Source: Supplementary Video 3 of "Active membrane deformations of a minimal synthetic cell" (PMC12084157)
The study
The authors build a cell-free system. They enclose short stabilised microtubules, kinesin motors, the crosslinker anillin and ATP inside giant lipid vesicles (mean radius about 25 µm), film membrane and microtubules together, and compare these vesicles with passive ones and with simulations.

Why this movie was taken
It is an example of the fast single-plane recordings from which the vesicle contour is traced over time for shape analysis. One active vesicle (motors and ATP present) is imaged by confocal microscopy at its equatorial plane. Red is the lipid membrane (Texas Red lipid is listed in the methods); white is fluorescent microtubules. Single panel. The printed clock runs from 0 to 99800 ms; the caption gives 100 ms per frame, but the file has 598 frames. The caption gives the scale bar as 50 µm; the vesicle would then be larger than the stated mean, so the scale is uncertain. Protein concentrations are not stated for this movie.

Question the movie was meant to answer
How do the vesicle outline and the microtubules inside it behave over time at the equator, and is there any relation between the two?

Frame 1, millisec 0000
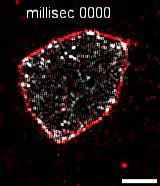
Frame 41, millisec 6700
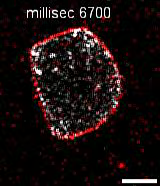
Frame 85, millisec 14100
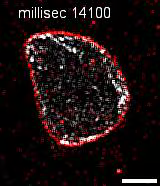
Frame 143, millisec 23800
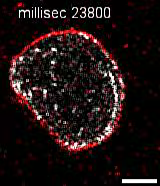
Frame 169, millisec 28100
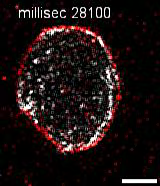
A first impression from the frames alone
Microtubules follow membrane bending by about one to two seconds on average. Seen: sharply bent membrane tends to hold more filaments, but the notes' rim-wide comparison is best when curvature is taken 1-2 s earlier (correlation only about 0.2, near zero when misaligned). Known: motor-driven bundles are usually expected to push first. Inference: the deformable wall may collect or steer bundles as much as bundles shape it, a mechanical feedback in which the outline is also an input. A clump lagging behind a travelling corner would give the same lag without any curvature sensing, so the lag needs splitting by corner motion.

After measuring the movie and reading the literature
Filament lag mostly reflects corners sliding along membrane
In two synthetic cells filmed in three movies, microtubules gather at sharply bent membrane and, at a fixed place, appear up to about a second after the bend, but most of this delay goes when the sliding corners are followed, so nothing here shows that bending recruits filaments.

The vesicle is a soft bag in which motor-driven microtubule bundles push on the membrane and slide along it. The first reader saw that bent membrane holds more filaments, that the match is best with curvature taken 1-2 s earlier, and suggested that the wall recruits filaments.

What speaks against my reading comes first. In the main movie alone, removing corner motion only halves the lag asymmetry, with all intervals spanning zero (7-13 corners), and its slow corners show the lag too. In Video 7 the paired drop is resolved in 2 of 6 settings and seen in 26 of 47 corners. No passive movie exists, and the simulation movie could not be used.

The measurement is real but modest. No frame is repeated; the step is 0.167 s. Curvature and filament signal correlate at about 0.3, against about zero when misaligned, with filaments 1.2-1.5 s later. Block resampling gives 0.2-2.5 s, and windows disagree. Radial deformation shows no resolved lag.

Video 7 shows the same vesicle for 399 s, the main movie lying at about 200-300 s. It gives about 300 s of unused data but not a second vesicle. Its lag is 0.5-0.8 s overall and 0.4-0.5 s before the main movie; an injected 2 s delay was recovered. So 1-2 s is partly luck of the window. Video 1, another vesicle, has the same sign, about 0.4 s.

The reader named the key test: remove corner translation. In Video 1 (21-52 corners, 8 settings) the asymmetry falls from 0.04-0.13 to between -0.04 and 0.04; the co-moving interval includes zero in 8 of 8, and the paired drop excludes zero in 6 of 8. In Video 7 (47 corners) it falls from 0.034 to 0.006, though 0.03 remains at the sharpest corners. At 45 corner births, filaments rise with curvature and peak about a second before it. Recruitment predicts the reverse. I conclude that most of the lag in these two vesicles is corner translation, at about 70%. Why clumps would trail is untested; the measured trailing, 0-2 degrees, is within error.

The paper reports the biology: density and deformation correlate at equal times (Fig. 3g-h), and travelling clusters carry deformations (Fig. 4). It speaks of feedback through soft confinement. I found no lagged correlation. Such feedback is known from simulations (PMC5039690, PMC8668962).

A weak feedback is not excluded, but nothing here requires it. The raw 35-250 ms recordings of several vesicles, analysed in corner frames, would settle it.

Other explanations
1. Curvature recruits or steers bundles. For: sign of the lag in both vesicles; residual co-moving asymmetry 0.04-0.08 in the main movie (CI includes zero) and 0.03 at the sharpest Video 7 corners; 11 of 13 tracks positive co-moving in the last 98 s of Video 7, mid panel (7 of 13 in the right panel); slow corners positive in Video 1 at fine smoothing (0.10-0.12). Against: co-moving near zero in Video 1 and Video 7; filaments rise with, not after, new corners. About 13%.
2. Chance excess in a short record. For: marginal bootstrap (P(lag<=0) 0.01-0.03), scattered sub-windows, only 0.4-0.5 s in the preceding 199 s. Against: Video 1, where the sign holds in 16 of 16 contour and band settings. Probably explains the size, not the sign. About 10% as the whole.
3. Repeats or channel delay. Repeats rejected. Main-movie channel moments: mixed signs, -0.50 to +0.67 s, too coarse. In Video 1 the channel contours have a small but nonzero asymmetry (0.039, CI 0.014-0.055), worth 0.07 s against 0.40 s. Methods say the channels are acquired 'at the same...' (passage cut). About 4%.
4. Out-of-plane bundles or external tubes. Masking tubes leaves 1.17 s; out-of-plane motion untestable. About 3%.

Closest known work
PMC12084157 (source, opened): equal-time density-deformation correlation and travelling clusters the same; no time lag found. PMC5039690 (Paoluzzi et al. 2016, opened at passages): simulated 2D flexible vesicles, density raises curvature and curvature traps more particles, a positive feedback; same idea as the reader's inference, but self-propelled particles in simulation. PMC8668962 (2021, opened at passages): simulated active polar filaments in an elastic vesicle, with feedback between boundary and filaments. PMC10733302, PMC7680900, PMC4709586: search abstracts only. Left as new: only the small lag at fixed angles and its fall in the corner frame, in two vesicles.

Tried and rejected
Repeated frames (none). Channel moments as a synchrony test: too coarse. Radial deformation instead of curvature: no resolved lag in the main movie or Video 7, though Video 1 shows one (asymmetry 0.026-0.115). Corner-amplitude lag in the main movie: from -2.7 to +3.8 s depending on threshold, unusable. Fast-against-slow split: supports translation in Video 7 only, not in Video 1 or the main movie. Simulation Video 9: near-zero or negative instantaneous correlation because filaments are seen through the whole volume; says nothing about lag. Video 2: no time course.

